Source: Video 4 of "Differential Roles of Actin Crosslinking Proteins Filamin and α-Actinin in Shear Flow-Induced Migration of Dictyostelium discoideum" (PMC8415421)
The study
The authors ask whether proteins that crosslink actin filaments, including filamin (ddFLN), take part in how single, growth-stage Dictyostelium discoideum amoebae respond to brief shear flow and migrate in it. They compare cells with and without each protein.

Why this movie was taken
It tests a chemical stimulus instead of a mechanical one. All cells are filamin-null (fln–) and express RBD-GFP, a Ras-binding domain that binds active Ras, so its position in the cell reports where Ras is active. Left panel, labelled "vector": cells with empty vector, so no filamin. Right panel, labelled "ddFLN": cells given back mCherry-tagged filamin; both cells shown were mCherry-positive. Only the GFP channel is shown, in grey (epifluorescence, 63x oil objective). Folic acid, a chemoattractant, is added to the bath at time 0 (100 µM final) as a global stimulus. One frame every 3 s, 20 frames; clock in min:s, from -00:12 to 00:45. No scale bar in the frames shown.

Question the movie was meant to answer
How does the RBD-GFP signal behave before and after folic acid is added, and does this differ between cells with and without filamin?

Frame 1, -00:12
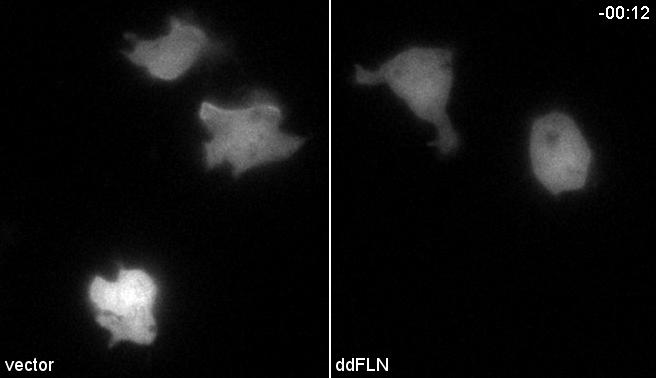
These amoebae are growth-stage Dictyostelium, which hunt bacteria partly by sensing the folate that bacteria release. From other work, folate binds the G-protein-coupled receptor fAR1, which acts through a G protein containing Gα4. Ras at the plasma membrane is then loaded with GTP, and Ras-GTP drives PI3K, TORC2 and actin assembly until GAPs switch it off. RBD-GFP waits in the cytosol and binds Ras-GTP, so activation should show as a brighter cell edge and a dimmer interior. A uniform folate rise should engage receptors all around the cell. Filamin crosslinks cortical actin filaments into a network, and the test is whether this chemical route to Ras needs it.

Twelve seconds before folate, Ras is mostly quiet: the reporter fills the cytoplasm in both panels, leaving dark spots that are probably vacuoles. The exception is the middle filamin-null cell, where RBD-GFP lines part of one ruffled margin, most likely a spontaneous Ras patch driving a protrusion, since no stimulus is present. Neither filamin-rescued cell shows such a patch; one extends two narrow processes and the other is compact. With so few cells, that is not yet a genotype difference. The brightest null cell probably expresses more reporter or is thicker, so its brightness does not mean more active Ras.

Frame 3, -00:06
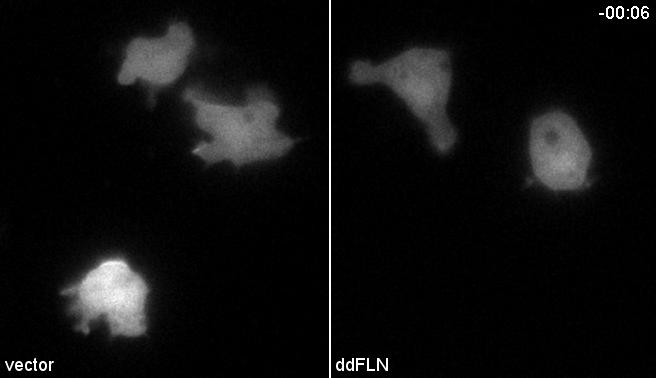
Without any folate yet, Ras is switching on and off locally in the filamin-null cells within seconds. The middle cell loses most of the RBD-GFP along its upper ruffled margin, while a small new focus appears at a corner on its side and is still there 3 s later at a pointed tip. The brightest cell fills in the notch between its two lobes, then gathers reporter in a crescent along that bulging margin. The cytosol stays bright, so only a little Ras is engaged.

From other work, such patches form by local positive feedback between Ras, PI3K and actin and are ended by GAPs; in growing cells they also organise macropinocytic cups. The filled notch could be a closing cup or simply a new protrusion.

The filamin-rescued cells show no clear patch and change shape less, the elongated one mainly blunting its processes. Chance could explain this with two cells, but it sets the baseline: the folate response must exceed these local flickers.

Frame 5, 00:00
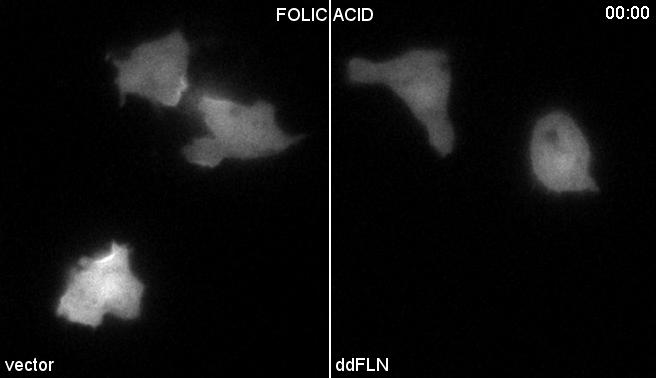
The filamin-null cells are still running their own local Ras cycles as folate goes in, and no cell has yet responded around its whole edge. In the brightest null cell, the Ras crescent first capped a narrow bulge. RBD-GFP now lines the concave margin beside that projection, while the opposite side spreads. An active-Ras patch in a hollow flanked by protrusions resembles a forming macropinocytic cup, although a retracting ruffle could look similar.

The middle null cell lost its pointed Ras focus within 3 s and pushed out a rounded lobe there, which now has a faint reporter rim. The top null cell broadens and shows a fresh patch at the corner facing its neighbour. Since these patches are local and the crescent predates folate, they are probably spontaneous.

The filamin-rescued cells keep an even cytosolic reporter; the compact one only remodels small pointed processes. Folate has probably had too little time to mix, bind its receptors and activate Ras.

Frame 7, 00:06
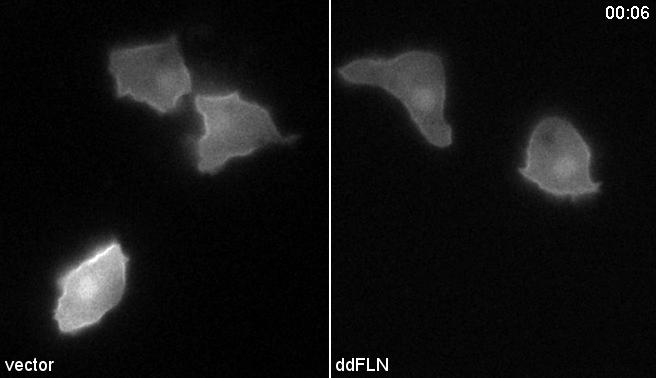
Folate has now switched Ras on around the cell edge in both genotypes, so this early chemical response does not need filamin. Within 3 s RBD-GFP outlines stretches of the edge in every cell, and by 6 s it lines most of it. Judged against each cell's own cytosol, the two filamin-rescued rims are at least as continuous as the null ones; the elongated rescued cell only looks weak because its reporter is dim. Neither rescued cell had any such edge signal before folate. Finer comparison of strength is unsafe, since reporter level and cell thickness differ.

The cytosol dims as the rims appear, as expected if Ras-GTP is drawing reporter from a shared pool, but only by about 5% in the middle and brightest null cells, whose outline areas hold steady. It dims by 13 to 18% in the other three, all of which also spread, the compact rescued cell by about 14%, so thinning probably contributes. A round bright area stays behind in each cell, probably the nucleus, whose reporter would leave more slowly.

In the brightest null cell the earlier Ras patch persists as the strongest stretch of rim, but its hollow straightens and the lobes smooth away, which weakens the cup reading. Cortical actin is probably being reorganised, though it is not labelled here.

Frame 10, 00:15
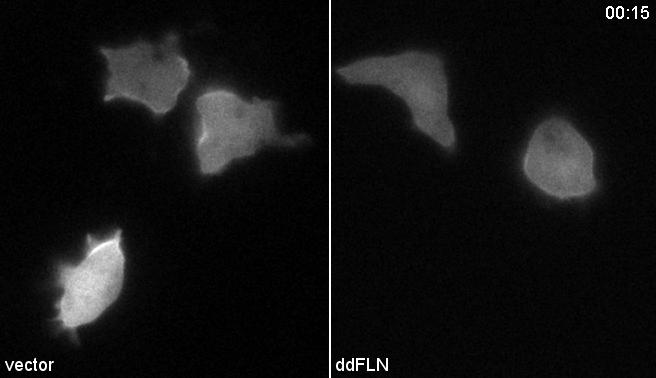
Ras is being switched back off along the edge in four of the five cells although folate presumably remains in the bath, so the response is adapting, while the top null cell lags. The RBD-GFP rims begin to thin at 9 s. By 15 s the two filamin-rescued cells keep faint stretches over roughly a quarter to a third of the edge, the elongated one mainly at a process tip; the brightest null cell keeps about as much, and the middle null cell little beyond a local patch in its notch. The top null cell still has rim along about half of its edge, now in stronger stretches. The cytosol recovers partly, and the nuclear area no longer stands out, as expected if released reporter refills the cytosol; the top cell's cytosol stays dim. From other work, folate recruits the RasGAP C2GAP2 to the membrane, and cells lacking it fail to adapt (PMC9745196); here that is an inference.

The compact rescued cell withdraws its pointed corners, but its outline stays 12 to 16% larger than before folate, so it has spread and smoothed, with no contraction like the "cringe" known after chemoattractant. The brightest null cell instead grows spikes and faint ruffles beyond its former edge, probably through new actin assembly. Its persistent Ras patch now lies between two projections, which reopens the cup reading. This shape difference rests on too few cells to attribute to filamin.

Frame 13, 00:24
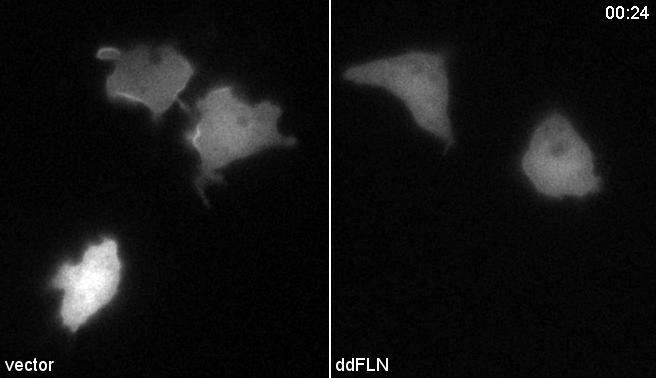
The whole-edge Ras response is now over in both filamin-rescued cells and in the brightest null cell, all clear by 21 s, while the middle null cell keeps only a local patch. With folate presumably still present, this supports adaptation of the whole-edge response, not a block on all Ras activation. The top null cell is the exception: RBD-GFP still lines about half its edge at 24 s, so shut-off speed differs even among cells without filamin.

In the brightest null cell, the patch that predated folate weakens by 18 s and is gone by 21 s, and the two flanking projections disappear. The cell also contracts, its outline shrinking about 13% from 12 to 21 s, so its brighter cytosol reflects thickening as well as reporter release. No internal vesicle appears, so a failed cup or collapsed ruffle is as likely as a closed one.

The top null cell pushes out a small lobe outlined by RBD-GFP, and within its lingering rim one stretch facing away from that lobe sharpens into a bright line. The middle cell keeps its Ras patch in a notch as membrane extends beyond it, yet also grows a ragged process with no clear enrichment. The compact rescued cell regains a pointed end and a small knob with no edge signal, while the elongated one starts to draw in, losing about 9% of its outline since 15 s.

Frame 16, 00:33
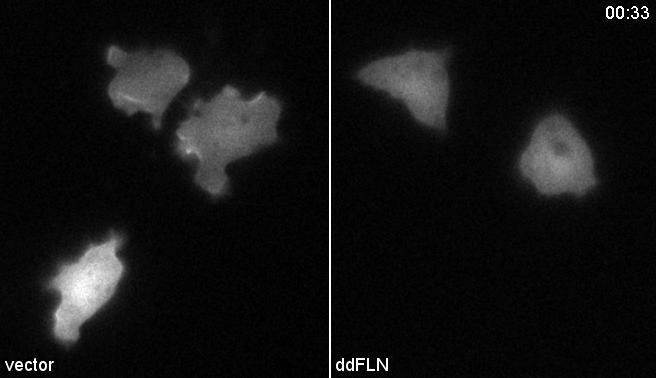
The filamin-null cells keep making and moving local Ras patches in steady folate, with no second whole-edge response, so local Ras excitability continues after adaptation. The top null cell now catches up: its lingering rim drops from more than half of the edge at 27 s to about a third at 30 to 33 s. In the middle cell, membrane spreads beyond the older patch, leaving RBD-GFP as a curved line and bright focus inside the new edge; a second arc appears in a notch on the opposite side by 30 s and strengthens by 33 s. The top cell likewise extends a faint fringe past its patch, which shortens, while its small lobe draws in and keeps a rim only on its outer side. Active Ras in a hollow with membrane growing around it fits macropinocytic cups, but no vesicle has sealed and folded ruffles could look similar.

The middle cell's ragged process fills into a rounded lobe, and the brightest cell lengthens at both ends, with only faint rims, probably by actin-driven protrusion.

The filamin-rescued cells show no clear patches; the elongated one retracts its processes. They were also quiet before folate, so this may be baseline behaviour.

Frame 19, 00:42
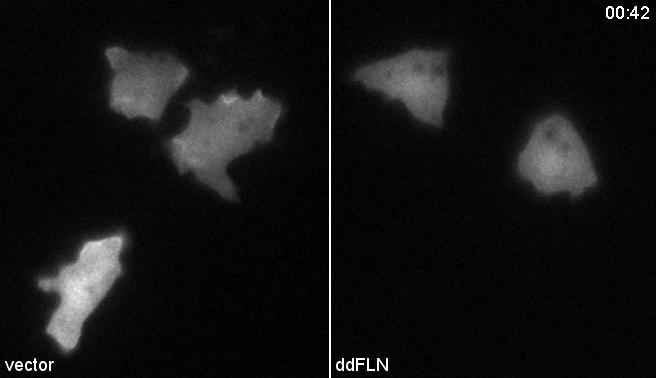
The filamin-null cells are now ending their older Ras patches while new ones strengthen elsewhere, so local excitability continues 42 s into folate without a second whole-edge response. In the middle cell, the focus behind the spreading edge is still bright at 36 s but largely gone by 39 s. On the opposite margin, the arc seen at 33 s fades, and RBD-GFP gathers in a neighbouring notch, remaining there at 42 s. The top cell's patch also shortens and fades as cytoplasm fills the fringe beyond it. Neither fading patch leaves a reporter-ringed vesicle, so these look more like extinguished ruffles or abandoned cups than completed macropinocytosis.

The brightest cell starts to line its broad end margin with RBD-GFP at 39 to 42 s, yet pushes out a small side knob without clear enrichment, and the middle cell's rounded lobe narrows into a patch-free point. Protrusion therefore need not coincide with detectable Ras activity.

The filamin-rescued cells hold their shape and stay patch-free; only their dark, probably vacuolar, compartments rearrange.

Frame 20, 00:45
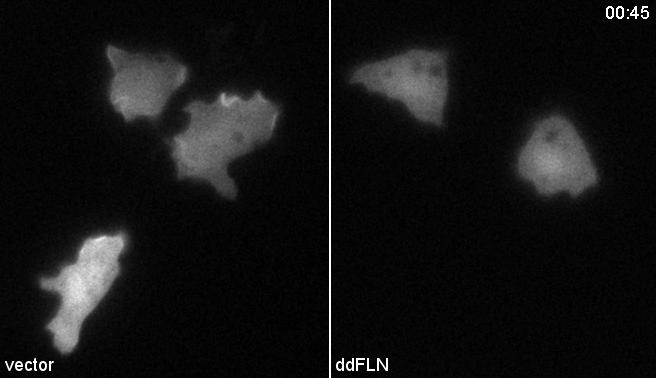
The filamin-null cells are still strengthening local Ras patches at 45 s, so their excitable Ras machinery is active after the whole-edge response adapted. In the brightest cell, the faint line on the broad end margin, building since about 39 s, sharpens into a short bright line, away from the side knob, which stays without a clear rim. The middle cell's patch brightens and curves around its notch, and a thin line already faint at 42 s stands out along the adjoining side; a cup is possible, but no vesicle has sealed. Its patch-free point blunts, and the top cell keeps a slightly brighter edge at the corner facing its neighbour.

The filamin-rescued cells barely change and stay patch-free. Across the movie, both genotypes activated Ras around the edge within about 6 s. Both rescued cells and two of three null cells had largely shut it off by 15 to 21 s, while the top null cell kept rim on about half its edge until about 27 s. Filamin is therefore not required to start this folate response. Whether it speeds shut-off or restrains the later patches cannot be judged from so few cells, and the rescued cells were quiet beforehand.

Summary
In growth-stage Dictyostelium, folate is known to act through a G-protein-coupled receptor to load Ras with GTP at the plasma membrane. RBD-GFP reports this by leaving the cytosol for the cell edge. From -00:12 to 00:00, filamin-null cells made local Ras patches that came and went within seconds, while the two rescued cells kept the reporter cytosolic. After folate, Ras switched on around the edge in all five cells: rims appeared at 3 s and were clear by about 6 s as the cytosol dimmed, partly because some cells also spread. The elongated rescued cell looked weak only because its reporter is dim; relative to its own cytosol its rim was among the most continuous. Rims thinned from 9 s and were largely gone by 15 to 21 s in four cells, while the top null cell kept rim along about half its edge until about 27 s. Because folate presumably remained, this looks like adaptation, probably through a RasGAP such as C2GAP2 (PMC9745196). The compact rescued cell spread by about 15% and lost its corners without contracting; the brightest null and the elongated rescued cell contracted later. From about 24 s to 45 s, null cells showed local, moving patches, some in cup-like notches, but none visibly sealed a vesicle. Rescued cells stayed patch-free.

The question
Before folate, RBD-GFP is mainly cytosolic, with local edge patches only in null cells (-00:12 to 00:00). After folate it moves transiently to the edge in both genotypes with the same onset (3 s) and a clear response at 6 s. Filamin is therefore not required for this global Ras response. In the paper's companion shear-flow movie, by contrast, the rescued cell shows a rim at 6 s while the null cell barely does, so these null cells' folate response argues against a general Ras defect. The movie answers the onset question clearly, but strength and shut-off only partly: there are three null and two rescued cells, expression and thickness differ, and shut-off varied from about 15 s to nearly 30 s among null cells alone. The 3 s sampling could also hide small timing differences. Later null-only patches (00:24 to 00:45) do not establish a genotype effect.

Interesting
1. Only null cells showed spontaneous local Ras patches here, before and after folate. Filamin might restrain cortical excitability, but confidence is low: there are two rescued cells, and the null cell in the shear-flow movie was patch-free before flow. Count patches in many unstimulated cells of both genotypes, matched for reporter level, including wild type.

2. In the brightest null cell, a Ras patch older than folate outlasted most of the whole-edge rim, fading only by 18 to 21 s, and the top null cell held rim until about 27 s. Local positive feedback may resist the global shut-off; confidence is moderate that both persisted, low on mechanism. Image RBD with a RasGAP or PIP3 reporter, using confocal microscopy to exclude folded membrane, and inhibit PI3K.

3. Null cells extended spikes, a point and a side knob without clear RBD-GFP enrichment (00:15, 00:42 to 00:45). Some protrusion may need little local Ras activity, or be driven by pressure. Confidence is moderate for the mismatch, since thin processes hold little reporter. Co-image RBD with an F-actin marker and a membrane marker, then inhibit Arp2/3 or myosin II.

